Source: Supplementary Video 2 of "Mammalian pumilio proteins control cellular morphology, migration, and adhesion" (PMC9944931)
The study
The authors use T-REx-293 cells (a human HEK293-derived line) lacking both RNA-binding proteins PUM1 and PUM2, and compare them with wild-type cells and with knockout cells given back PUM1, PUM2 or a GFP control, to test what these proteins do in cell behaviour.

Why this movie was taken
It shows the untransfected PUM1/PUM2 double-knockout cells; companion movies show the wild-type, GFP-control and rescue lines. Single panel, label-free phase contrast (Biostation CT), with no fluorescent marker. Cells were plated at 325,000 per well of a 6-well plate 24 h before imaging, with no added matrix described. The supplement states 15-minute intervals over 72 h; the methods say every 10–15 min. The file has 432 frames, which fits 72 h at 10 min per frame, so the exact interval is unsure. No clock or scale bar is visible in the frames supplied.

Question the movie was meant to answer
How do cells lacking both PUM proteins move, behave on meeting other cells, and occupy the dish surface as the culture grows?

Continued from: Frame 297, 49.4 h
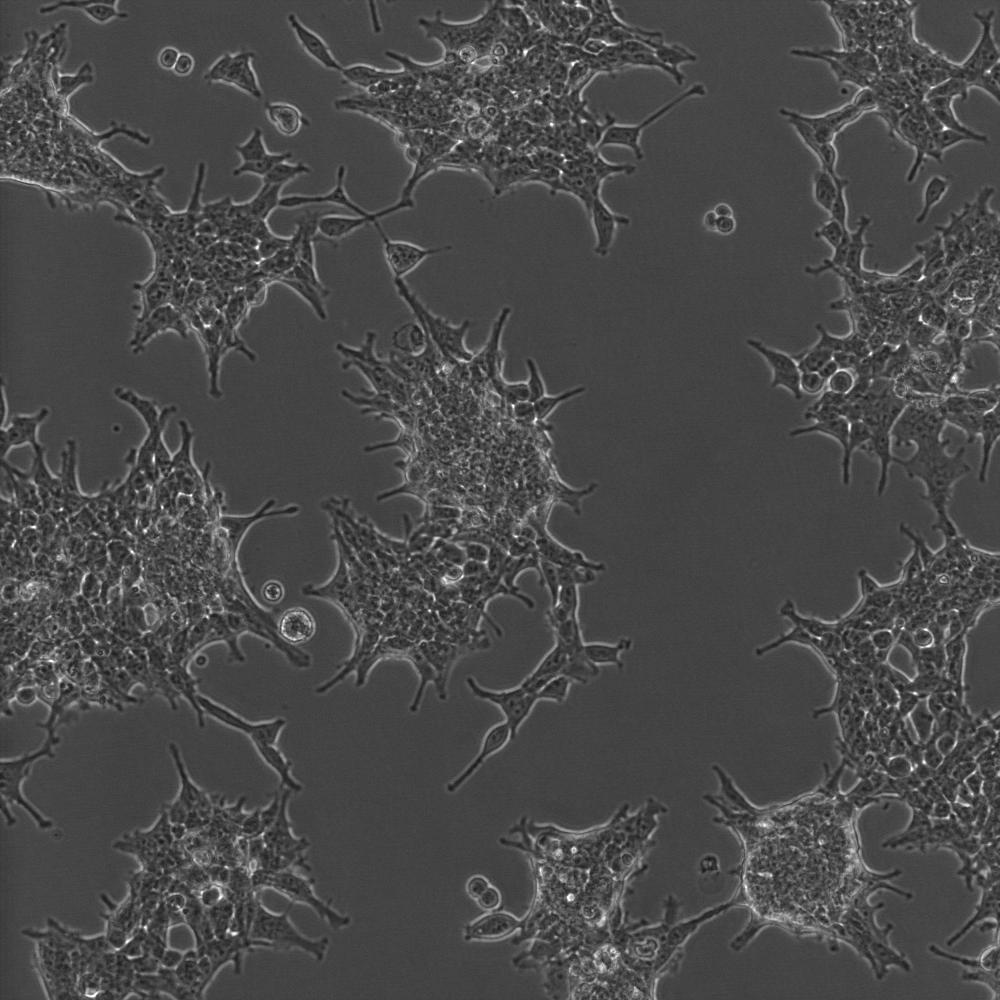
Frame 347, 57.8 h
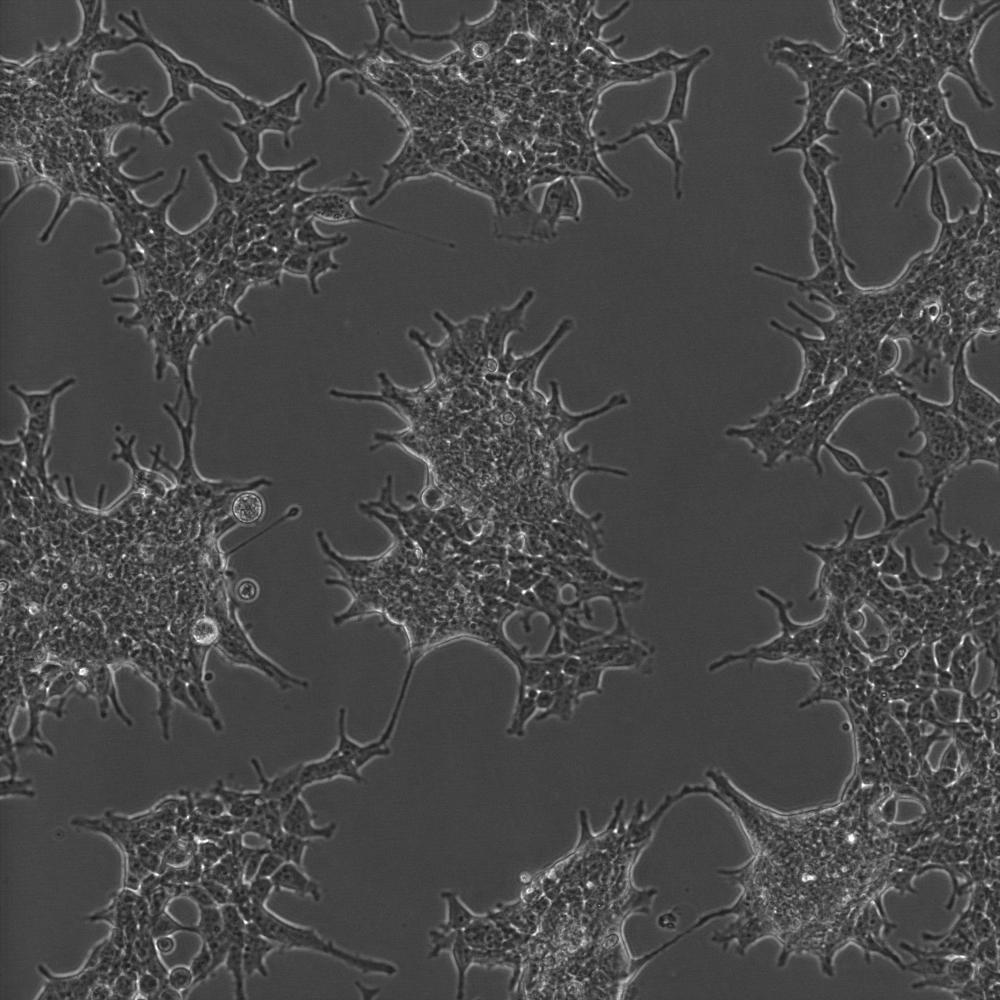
The double-knockout islands now form a network in which new links carry visible tension, and several fail soon after forming. The left-of-centre island extends an arm downward that meets a process from the left-edge island at around 53 h and lasts as a taut bridge. The left-edge island also touches the central mass at about 53 h and the lower-left island at about 54 h, but the first contact has parted by 55.5 h and the second by 57.5 h. At the central mass, the hanging chain shortens by 52.3 h and folds against its parent, enclosing a bare gap. Beside it, another process lengthens from about 56 h and reaches the lower-left island by 57.8 h. Integrin-anchored protrusion probably makes these contacts; actomyosin and cadherins then stretch them thin.

The lower-right dome arches across to the lower-central island by about 53 h, between concave edges, yet its centre stays dense and thick. The upper spindle cell loses the central mass by 50.8 h and is drawn against the left-of-centre island; its tail tip stays put and the tail lengthens, so rear adhesion still holds.

At upper right, the three lobes close into one body by 49.8 h, which becomes one spindle by about 51 h. Such quick reversal fits failed tripolar cytokinesis, or blebbing.

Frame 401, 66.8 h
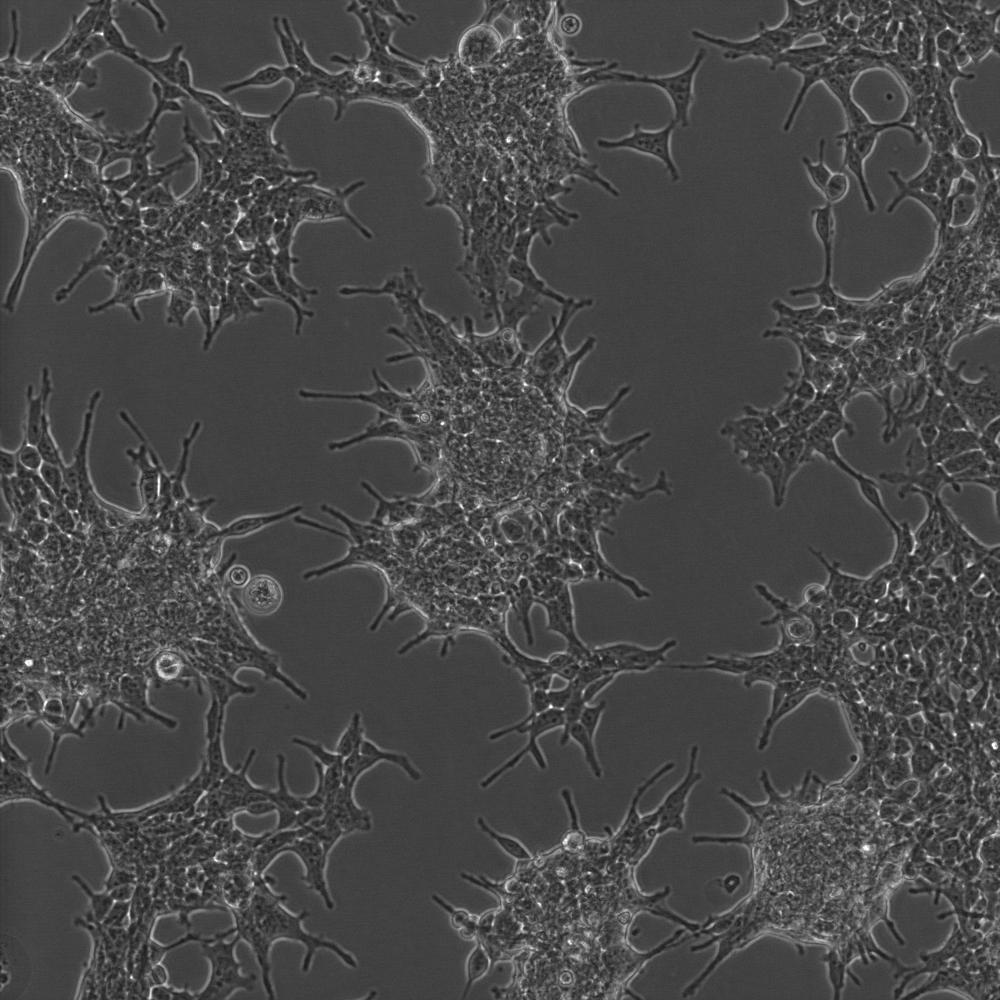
The double-knockout colonies keep exchanging partners: old bridges fail as new ones form, so the network remodels rather than closing into a sheet. The central mass's thread to the lower-left island thins and is gone by 61.5 h. By then that island has joined the left-edge island above by a narrow arm that thickens by 66.8 h. The left-edge island's taut bridge to the left-of-centre island breaks by 63.8 h, and the left-of-centre stump withdraws. Tension on few junctions or a thin cell body probably causes these failures.

Meanwhile, the top island extends a tongue downward, touches the central mass at about 63.8 h and broadens the contact. The central mass's lower cells also reach the right-hand island by a fine process, still thread-like at 66.8 h. Finger-like processes line most free margins, probing bare ground.

The spindle cell's long tail, its tip fixed to one spot for about 12 h, retracts only between 63.8 and 65.2 h, so rear release is possible but very slow. The lower-right dome's arch to the lower-central island parts by about 61.5 h, and the dome stays compact, so tension borne by that link did not flatten it.

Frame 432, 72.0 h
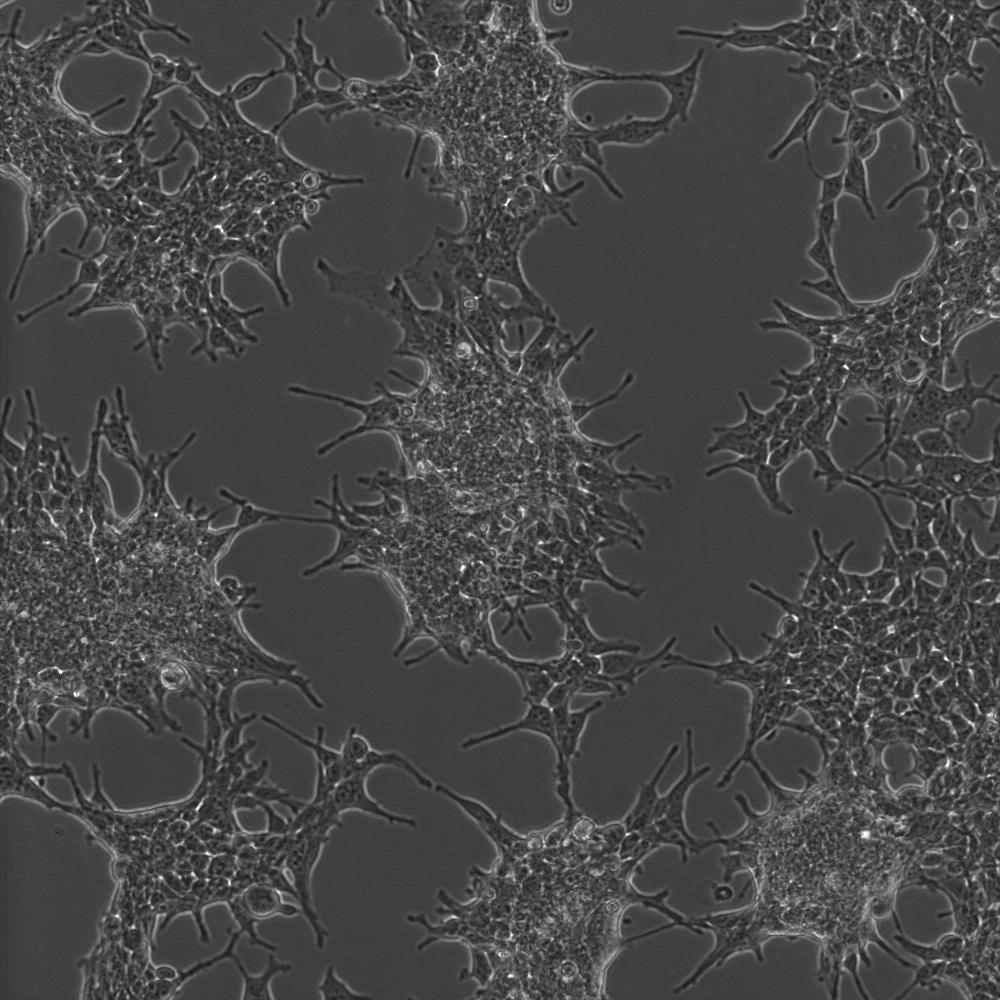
The double-knockout colonies are closing the network by touching at the tips of their processes, and in this interval links form more than they fail. A spindle cell on the left-edge island meets a central-mass process by about 68.5 h. The cell at its base looks round near 70.3 h and triangular by 71.2 h, while a straight, apparently taut thread holds. The central mass's hanging chain reaches the lower-central island by about 70 h, and the lower-left island's arm meets that island by 72.0 h. Cadherin contacts probably form at these tips, then bear actomyosin tension.

At the top of the central mass, a finger-like process widens from about 69.5 h into a thin, faint sheet, probably Arp2/3-driven lamella, as the joining tongue broadens. The lower-right dome stays thick.

After 72 h, these cells still adhere, crawl and grow, yet wide bare ground remains between piled colonies. Whether losing the PUMs causes this patchy coverage needs the wild-type and rescue movies.

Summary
Cells lacking PUM1 and PUM2 still attach, crawl, cohere and divide. Cohesion, probably cadherin-based, and contraction, probably actomyosin-driven, compete with integrin-anchored spreading. At 0 h they are scattered single cells, pairs and small clusters covering about 14% of the field. Collisions gather them into fewer, larger groups while coverage hardly changes (about 16% at 16 h), and by 27.4 h most cells sit in compact islands with short pointed margins. Individual islands alternate between contraction and spreading: the central one loses its corners at about 21.5 h and regains them by 23.7 h. From about 35 h, outstretched corners increasingly meet first, and by 40.9 h the islands are flatter, spiky and linked by arms. Some links widen into continuous colonies by 49.4 h, while others thin and break, as at 61–64 h. Three cells followed from birth divide again after about 20–21 h (8.2 to 28.3 and 29.0 h; 21.2 to 41.7 h). By 72.0 h thick colonies form a network over about 57% of the field. Times assume 10 minutes per frame, which fits 432 frames in 72 h.

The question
Single cells move by repeated elongation, rounding and slow rear retraction; one tail tip stays fixed for about 12 h. Cells that meet usually adhere and are absorbed into islands, although some contacts reverse and cells leave or change partners. The population gathers first (0 to 27.4 h), then expands and bridges (40.9 to 72.0 h). Area grows only about fourfold, although a sustained 20 h cycle would give roughly twelvefold more cells, so piling, cell loss or slower cycling elsewhere must take up the difference. The companion movies show what is unusual: in one field each, wild-type cells start at 16% coverage, reach about 90% by 36 h and 97% at 72 h. GFP-control knockout cells go from 21% to 45%, and knockout cells given PUM1 or PUM2 reach 84% (from 25%) and 78% (from 22%). Poor surface occupation therefore accompanies PUM loss, and either PUM largely but not fully restores it. Unequal starting densities and single fields limit the comparison, and coverage alone cannot separate growth from spreading.

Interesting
1. Island margins change from short points (27.4 h) to long finger-like processes (72.0 h). Deposited matrix, secreted factors or crowding could promote protrusion. The change is clear, the cause a guess; plating fresh cells on conditioned matrix or in conditioned medium would separate these.

2. Neighbouring islands contract and spread out of step, so the switch is probably local, perhaps through adhesion turnover and Rho/Rac balance, rather than a shared medium effect. I am fairly sure of the asynchrony, less of the mechanism. Traction-force imaging with RhoA and Rac1 biosensors, plus myosin inhibition, would test it.

3. Three rounded cells became three-lobed (17.7, 25.0 and 49.4 h). Two of them then drew together and re-spread as one cell, one within about half an hour of cleavage, suggesting tripolar cytokinesis that failed, or merely blebbing. Bipolar daughters can also huddle and look like one cell, for an hour or so after 8.2 h and about 11 h after 21.2 h, so an outline alone is weak evidence. PUMs repress the mitotic kinesin KIF18A in a human germ-cell line (PMC7796173), but a link here is a guess and this could be a trait of 293 cells. Histone and tubulin reporters, with ploidy measurements across wild-type and rescue lines, would decide.

